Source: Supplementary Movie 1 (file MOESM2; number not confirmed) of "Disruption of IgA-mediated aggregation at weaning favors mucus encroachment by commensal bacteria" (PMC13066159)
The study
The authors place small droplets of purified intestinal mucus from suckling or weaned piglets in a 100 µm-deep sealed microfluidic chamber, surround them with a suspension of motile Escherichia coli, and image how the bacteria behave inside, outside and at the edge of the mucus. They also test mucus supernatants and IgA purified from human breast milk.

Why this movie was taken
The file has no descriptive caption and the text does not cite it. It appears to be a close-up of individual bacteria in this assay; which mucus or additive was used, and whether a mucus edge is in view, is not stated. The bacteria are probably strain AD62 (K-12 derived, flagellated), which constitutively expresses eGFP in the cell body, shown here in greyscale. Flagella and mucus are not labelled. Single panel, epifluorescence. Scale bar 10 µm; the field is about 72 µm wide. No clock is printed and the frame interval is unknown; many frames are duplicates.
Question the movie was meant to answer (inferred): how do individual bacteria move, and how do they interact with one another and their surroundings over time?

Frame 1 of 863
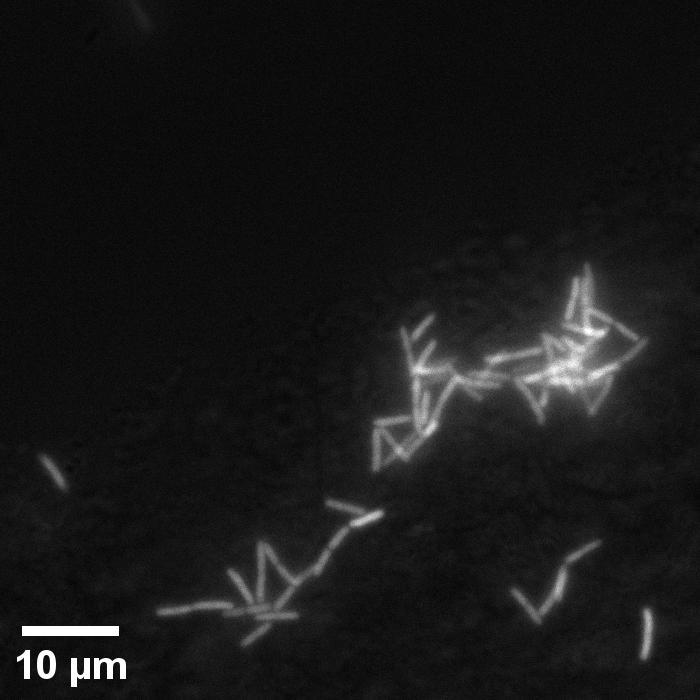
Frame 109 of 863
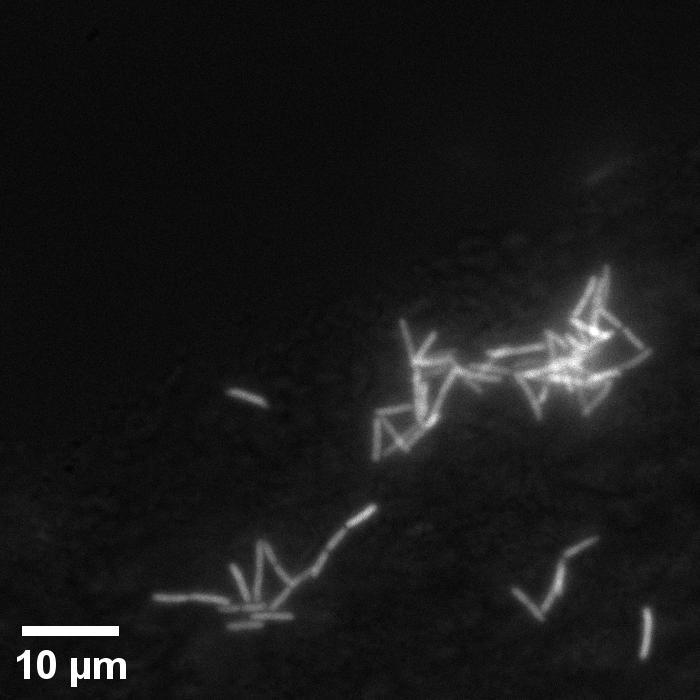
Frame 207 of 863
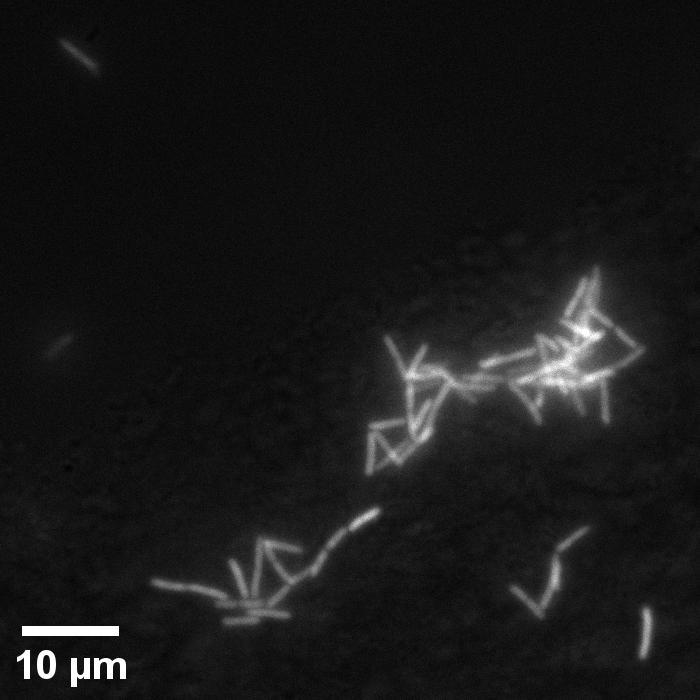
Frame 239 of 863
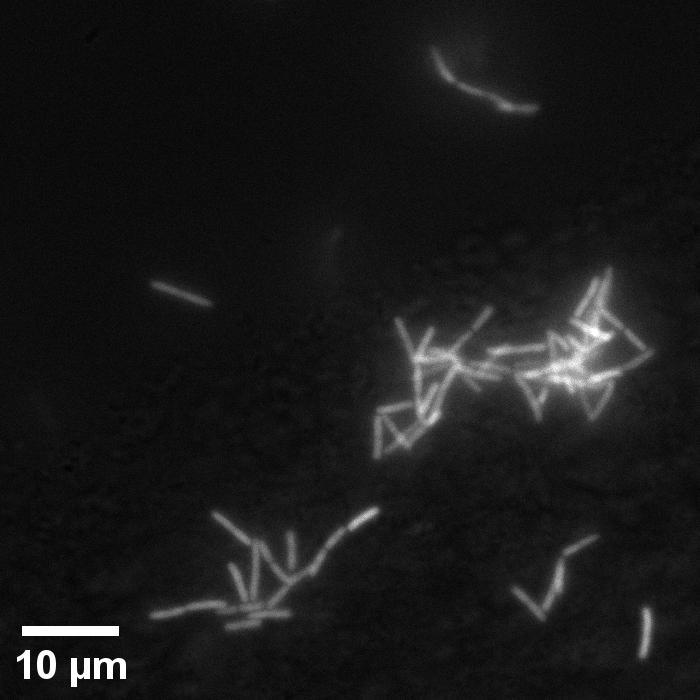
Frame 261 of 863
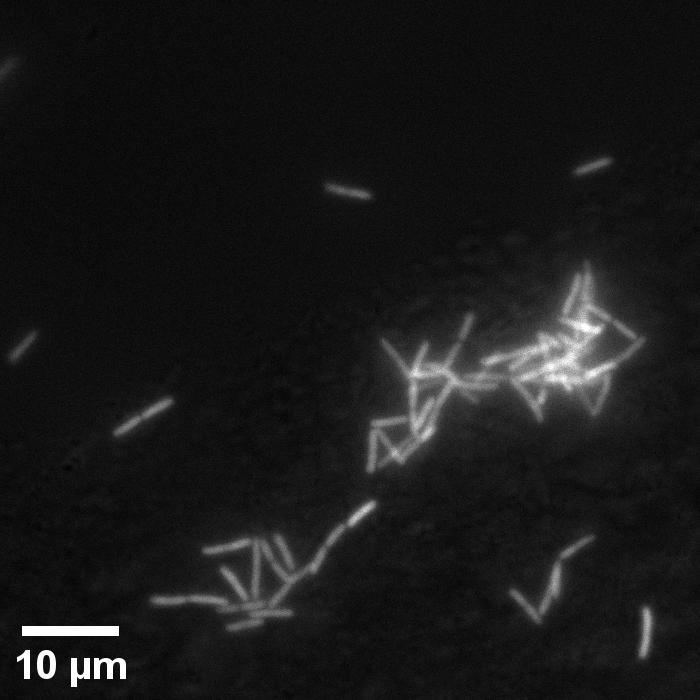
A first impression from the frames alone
The network is almost flat: dozens of linked cells share one focal plane in a 100 µm deep chamber. Seen: nearly all rods of a network about 50 µm long, plus the separate chain and lone rod, are sharp together in every sampled frame and lie close to full length in the plane. Only the upper arm (799, 813), part of the hanging V and the haze around the large cluster's right side suggest depth. Known: a freely suspended aggregate built by random capture should extend in depth, and E. coli swimmers accumulate near walls. Inference: capture probably happens in a thin layer at the chamber wall, perhaps where the mucus droplet meets the glass, so the surface may help assemble the network and 'mucus capture' may be partly surface-assisted. The notes treat wall holding only as an option for still cells.

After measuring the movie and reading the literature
Linked bacteria form a mostly flat, in-focus sheet
In one movie, bacteria clumping at the edge of piglet mucus lie mostly level in one thin layer, as do most visible swimmers there, perhaps because the layer is next to the glass; but the biggest clump seems thicker, and the paper's own picture shows clumps at other heights.

The missing tests come first: there is no z-stack, visible glass, stated focal height, or second movie, so a role for the wall in building this network is untested. One figure of the paper speaks against the wall being required.

The first reader saw an aggregate lying flat. This is partly right. The movie shows the interface of suckling piglet 1's mucus at 63X. A detector that passes its control for rods blurred by 0.8 µm or more finds 0 of 228 blurred segments in the small cluster and chain, 2 of 63 in the V and 4 of 66 in the upper arm, but 61 of 277 in the large cluster. The large cluster also gives 14-21% more diffuse light than expected from its sharp rods, at 3 of 3 time points, with an approximate halo model. Its core is probably several cells deep, although overlap of rods may add to this. The upper arm swings out of focus.

Is this plane special? Probably. Of moving detections, 234 of 402-496 are sharp, against about 14% for evenly spread swimmers, and blurred swimmers were always recoverable. Of 219 sharp in the middle, 206 are sharp at both ends (44 of 47 when thinned), while clearly tilted synthetic rods pass in 1 of 103; weak tilt passes in 26 of 51, so the layer is level only roughly. Of 45 linked sharp swimmers, 38 remain sharp after the next step, with 43 more unlinkable. Level swimming beside a surface is known E. coli behaviour and the simplest reading. Handedness of swimming, the direct wall test, was too sparse and, if anything, unhelpful.

Does the wall matter for aggregation? Nothing here shows it. Fig. S3 has sharp aggregates beside several strongly blurred ones, thus at other heights; some may sit on the opposite wall. Linked V-shaped groups swim out of focus in the fluid, and Fig. 3b shows clumping without a droplet. Selection of a flat slice by the operator explains much of the impression. Joins to the network were not counted, and at least one arriving cell was dim.

All supplementary figures of the droplet assay were opened; they report 2D areas and intensities, not thickness. What remains is a caution: this single-plane view follows a thin, probably wall-adjacent layer, and aggregate shape there may not represent mid-depth. A z-stack at known heights would decide.

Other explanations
(a) Focus and field selection: a flat slice was chosen and the rest is unseen. For: single-plane widefield, large-core haze and 61 of 277 wide segments, blurred aggregates in Fig. S3. Against: 0 of 228 wide in small cluster + chain, and level swimmers in the fluid. About 35% as the main account of flatness; partly true in any case. (b) Spread mucus foot or mucus surface sets the plane. For: mucus texture is in focus and drifts with the rods. Against: swimmers are also level in the fluid. About 15%. (c) Clumps settled on the floor. Against: Percoll density matching of single cells; rods add in place. Clump density is untested. About 5-10%. (d) Large depth of field. Against: swimmers and the upper arm visibly blur. NA unknown; about 5%.

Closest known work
Nearest: PMC12423643 (opened): 3D holographic tracking shows surface accumulation in six microbes, most pronounced in E. coli and Salmonella, with bodies aligning to the surface. Same: a thin layer of level swimmers. Differs: no mucus, antibody or aggregates. What is left as new: only the suggestion that mucus/IgA aggregates seen in such a layer take a flat shape, in one movie. PMC5082759 (opened): trapping of E. coli near a solid surface in still fluid; no aggregates. PMC10232770 (opened): motility speeds IgA agglutination of Salmonella in tubes; no wall or flatness. PMC8154420 (opened): SIgA 'large sheets' versus lacy IgG clusters, by electron microscopy after centrifugation, so not evidence about walls. PMC13066159: source (opened). My searches cover titles and abstracts only.

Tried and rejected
Swimming handedness as a wall test: 16 turns in sharp tracks, mean -4.8 +/- 2.6 deg; 23 with defocus, -8.8 +/- 3.6 deg. A near-wall signal should be stronger in sharp tracks and is not; too few to decide, but it does not support the wall. Strict tracking: most tracks one or two points, and only 7 movers of 5 or more points, 3 turning one way and 4 the other. Camera specks as a glass marker: do not follow sample drift. Narrow ridge detector as proof of flatness: fails its control at 1.65 µm blur. Frame-to-frame correlation returned no value. Thickness in µm: impossible without NA. The earlier statement that joining cells arrive in plane is withdrawn: joins were not counted, and one cell near the upper arm at 359-371 was dim while arriving.

